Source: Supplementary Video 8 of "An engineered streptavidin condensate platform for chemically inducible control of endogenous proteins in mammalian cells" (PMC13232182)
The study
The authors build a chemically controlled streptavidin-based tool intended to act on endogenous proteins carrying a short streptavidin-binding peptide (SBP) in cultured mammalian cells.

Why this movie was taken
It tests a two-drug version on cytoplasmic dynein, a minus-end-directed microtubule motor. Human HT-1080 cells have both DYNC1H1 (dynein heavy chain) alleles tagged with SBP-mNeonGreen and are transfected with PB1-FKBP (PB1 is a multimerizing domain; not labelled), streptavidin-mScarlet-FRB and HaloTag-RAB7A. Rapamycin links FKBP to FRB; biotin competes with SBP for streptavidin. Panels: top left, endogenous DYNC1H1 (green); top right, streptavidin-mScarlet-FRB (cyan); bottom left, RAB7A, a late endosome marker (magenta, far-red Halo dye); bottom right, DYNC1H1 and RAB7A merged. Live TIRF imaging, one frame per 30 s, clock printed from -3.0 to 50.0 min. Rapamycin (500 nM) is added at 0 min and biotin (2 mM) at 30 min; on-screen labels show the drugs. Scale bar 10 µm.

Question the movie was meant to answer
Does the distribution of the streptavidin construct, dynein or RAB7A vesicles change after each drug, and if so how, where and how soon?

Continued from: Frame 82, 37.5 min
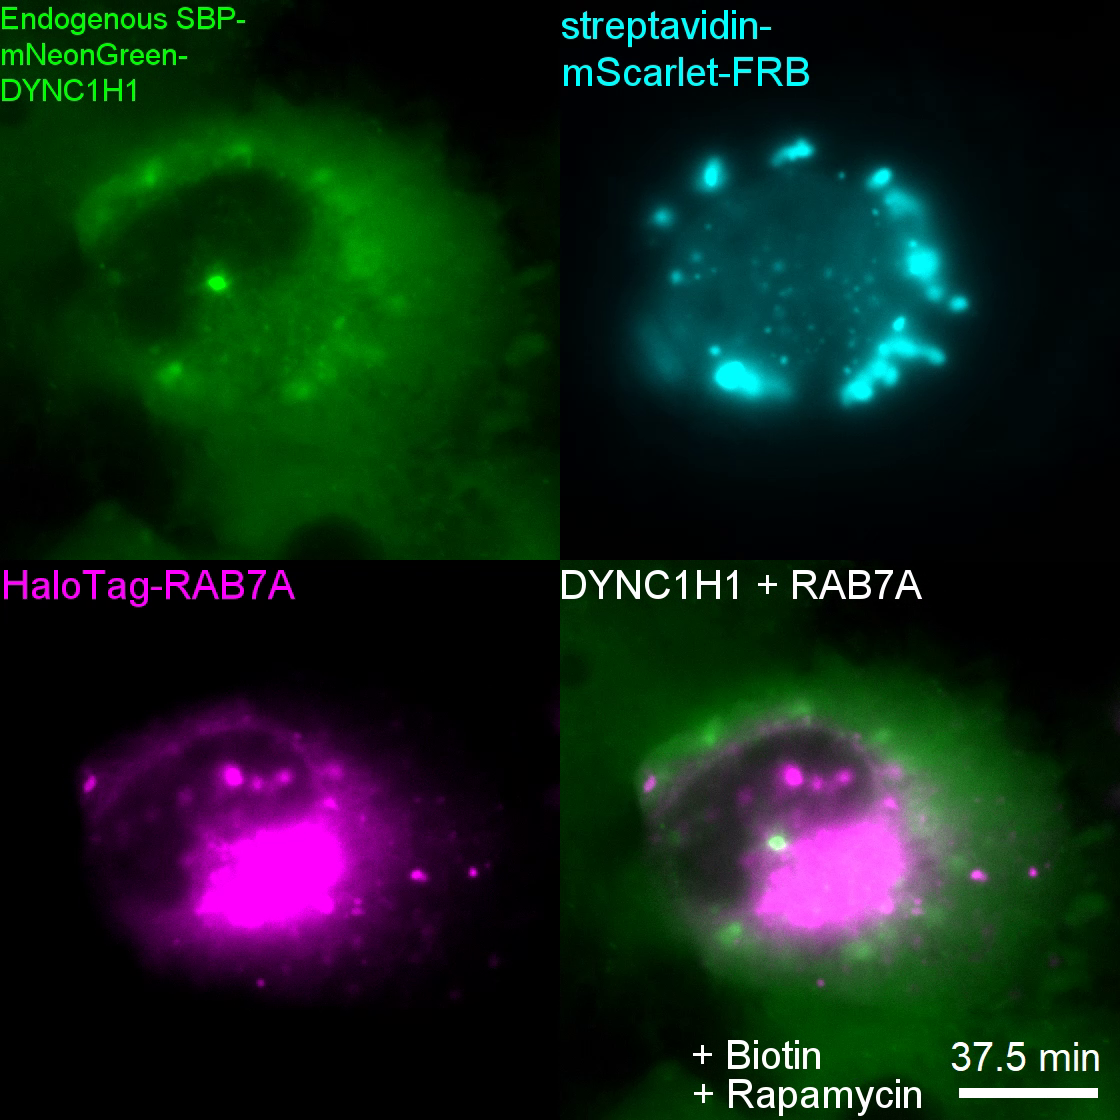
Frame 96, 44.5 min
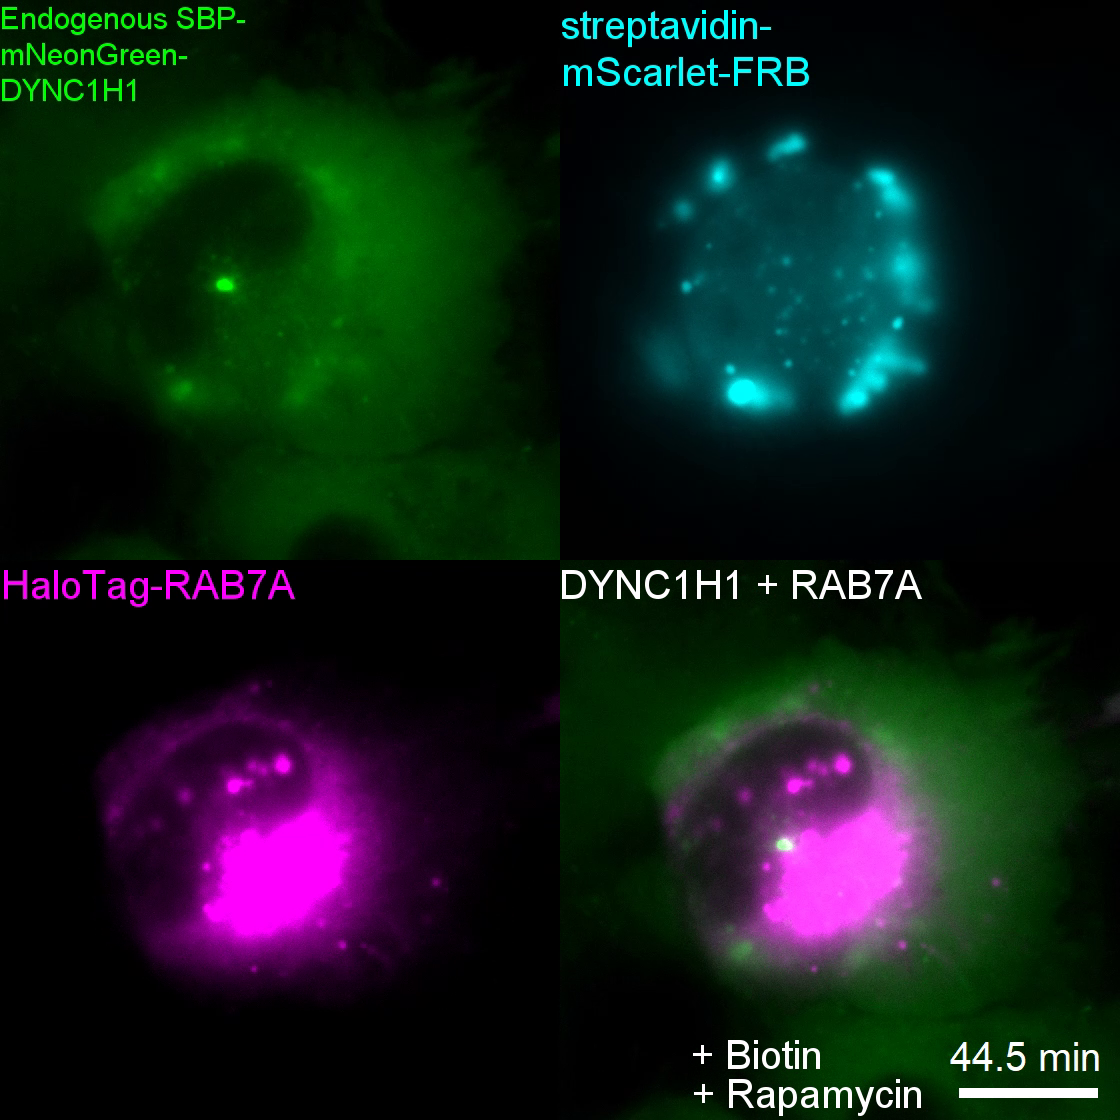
The released state holds, and RAB7A late endosomes settle back into an inward-biased distribution. Dynein stays diffuse in the broad cytoplasm, with no return to bright clusters although rapamycin is still present, as expected if biotin keeps streptavidin's SBP sites occupied. Only faint dynein remains at the ring, while streptavidin aggregates survive, supporting a scaffold independent of the dynein bond.

RAB7A recovery finishes early in this interval: the roughly ten remaining outer vesicles fall to three or four by about 41 min and then hold, with one or two in the broad cytoplasm. The juxtanuclear mass becomes taller and rounder beside the presumed centrosomal focus. Several vesicles over the nucleus stay, so not every endosome rejoins the mass.

Some streptavidin clumps facing the broad cytoplasm still creep inward by about 1 µm after losing most dynein, again showing that convergence does not need crosslinked motors and favouring actin flow or general cytoplasmic contraction, although residual dynein could contribute. The opposite cell edge also draws in by about 1 µm, so some movement may reflect a change in cell shape.

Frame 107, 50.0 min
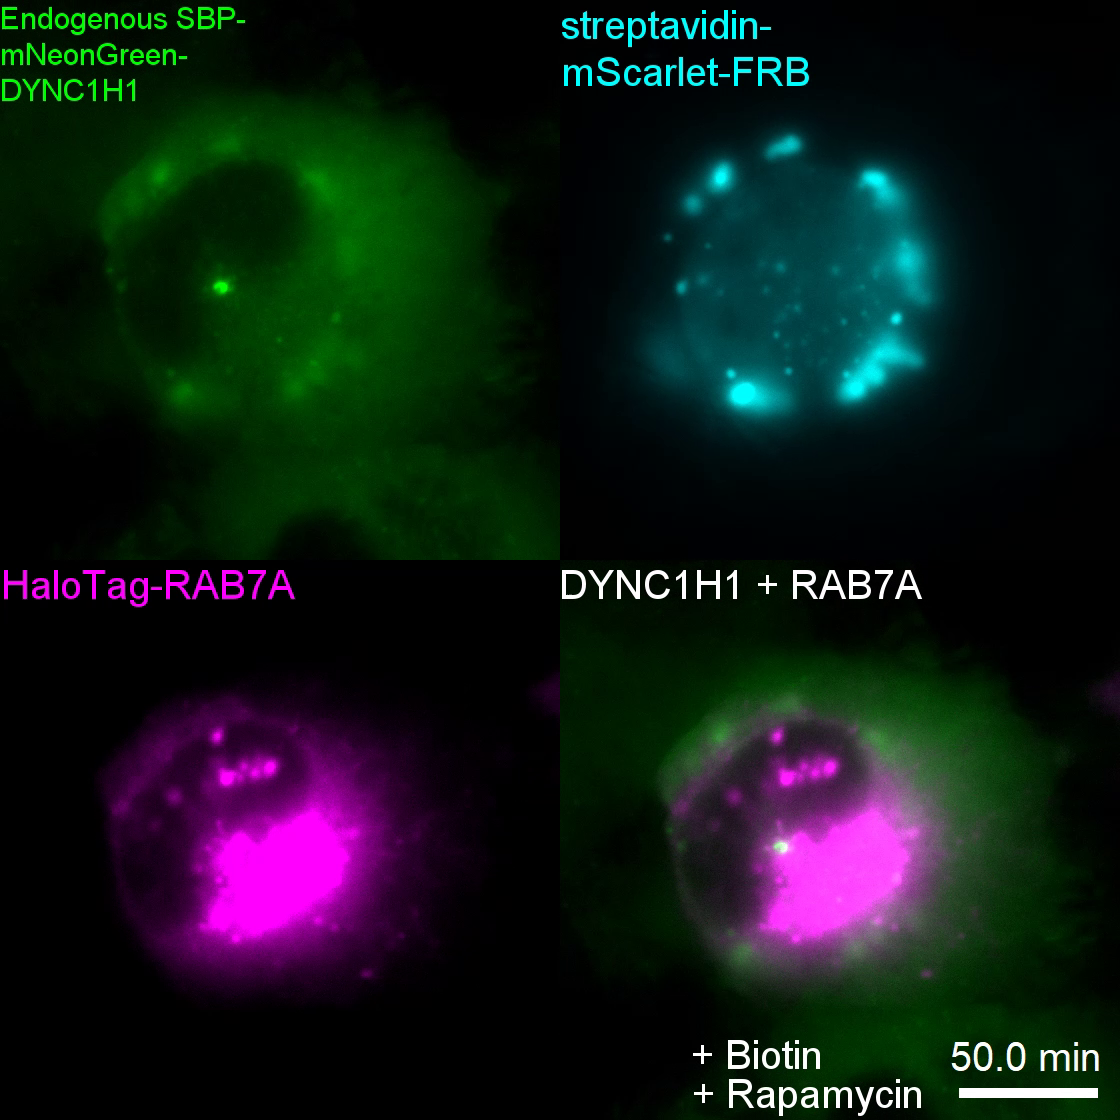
The system has settled into its biotin-released state. Dynein stays diffuse and does not recluster, and late endosomes are held mainly near the nucleus, with their mass beside the presumed centrosomal focus almost unchanged. The slight dimming of dynein also affects neighbours, so bleaching or focus is likelier than renewed sequestration.

A few RAB7A vesicles still move. The lone vesicle in the broad cytoplasm lingers until about 48 min and then disappears, another appears briefly near the upper cytoplasm, and one below the mass drifts outward by roughly 2-3 µm. Recovery therefore looks like a balance in which kinesin still acts but dynein prevails, rather than a one-way return. One bright vesicle appears at the nuclear margin by 45.5 min and remains.

Streptavidin clumps persist, most moving less than 1 µm, so their inward creep has nearly stopped. Faint dynein still overlaps several, suggesting incomplete release or slight residual binding. Biotin thus restores dynein and most endosome positioning within minutes without dissolving the rapamycin-built scaffold.

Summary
Cytoplasmic dynein carries RAB7A late endosomes inward against kinesins. At -3 min dynein is diffuse, with a presumed centrosomal focus, and endosomes are packed beside the nucleus. Rapamycin gathers streptavidin and dynein into shared puncta by 0.5-1.0 min, starting at thin cell margins, and branched aggregates by 4 min, probably through PB1 multimers and tetrameric streptavidin, leaving the cytosol dynein-poor. The aggregates drift inward at about 0.4-0.8 µm/min at first, then more slowly, and compact into a perinuclear ring by 23.5 min. From 6-7 min some RAB7A vesicles spread outward, probably carried by kinesin, reaching a plateau of roughly 20-30 by about 15 min, though the juxtanuclear mass remains.

Biotin, added at 30 min, releases dynein abruptly between 32.0 and 32.5 min, presumably by displacing SBP. The streptavidin scaffold stays, so the drugs act on separate links. Outer vesicles thin out from 33.5 min and reach three or four by about 41 min, consistent with dynein re-engaging cargo. By 50 min dynein is still diffuse and endosomes are mostly juxtanuclear.

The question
Yes, all three change. After rapamycin, streptavidin and dynein cluster within 0.5-1.0 min, then collect around the nucleus (9.5 and 23.5 min); RAB7A vesicles partly disperse from 6-7 min. After biotin, dynein begins returning to the cytosol by 2.5 min, outer vesicles start to fall about a minute later, and streptavidin stays clustered to 50 min. The answer is clear for dynein and streptavidin, with diffuse dynein in neighbours as an internal control. It is partial for RAB7A: dispersal is modest, return journeys are unresolved, TIRF misses deep vesicles, and this is one cell. A companion movie supports the cargo response: in a cell with preformed dynein clusters, RAB7A packed at the cell tip leaves it mostly within 2-7 min of biotin, after dynein is freed. Timing supports dynein as the cause, but RAB7A controls lacking streptavidin or SBP are needed.

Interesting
1. The scaffold converges on a perinuclear ring and creeps on briefly after losing most dynein. In the companion SBP-YFP movie, clusters without tagged dynein also converge, about 5 µm in 35 min, and creep on after biotin. Dynein binding is therefore not required; actin flow or cytoplasmic contraction may drive it, with dynein perhaps speeding it earlier. Confidence: high for the movement, low for the cause. Test: inhibit myosin II, depolymerize actin or microtubules, and compare SBP-dynein with SBP-YFP clusters in the same cell line.

2. Most RAB7A stays juxtanuclear through about 30 min of dynein depletion. In other cells the ER protein RNF26 helps hold a relatively immobile perinuclear endosome cloud (PMC4930482), so these endosomes may be tethered; they may instead lack active kinesin or retain some dynein. Confidence: high that the mass persists, low for the reason. Test: track vesicles in 3D, deplete RNF26 or other tethers, or recruit kinesin-1 to RAB7A.

3. The presumed centrosomal dynein focus becomes irregular, with streptavidin puncta around it, then compact again after biotin, shifting about 2 µm from the moment dynein is released. Dynein pulling on microtubules helps position centrosomes in other cells (PMC7348834), so clustering may disturb centrosome positioning. Confidence: moderate for the shape change, low for its meaning, since the cell edge also moves. Test: image a centrosome marker and microtubules through both drugs.

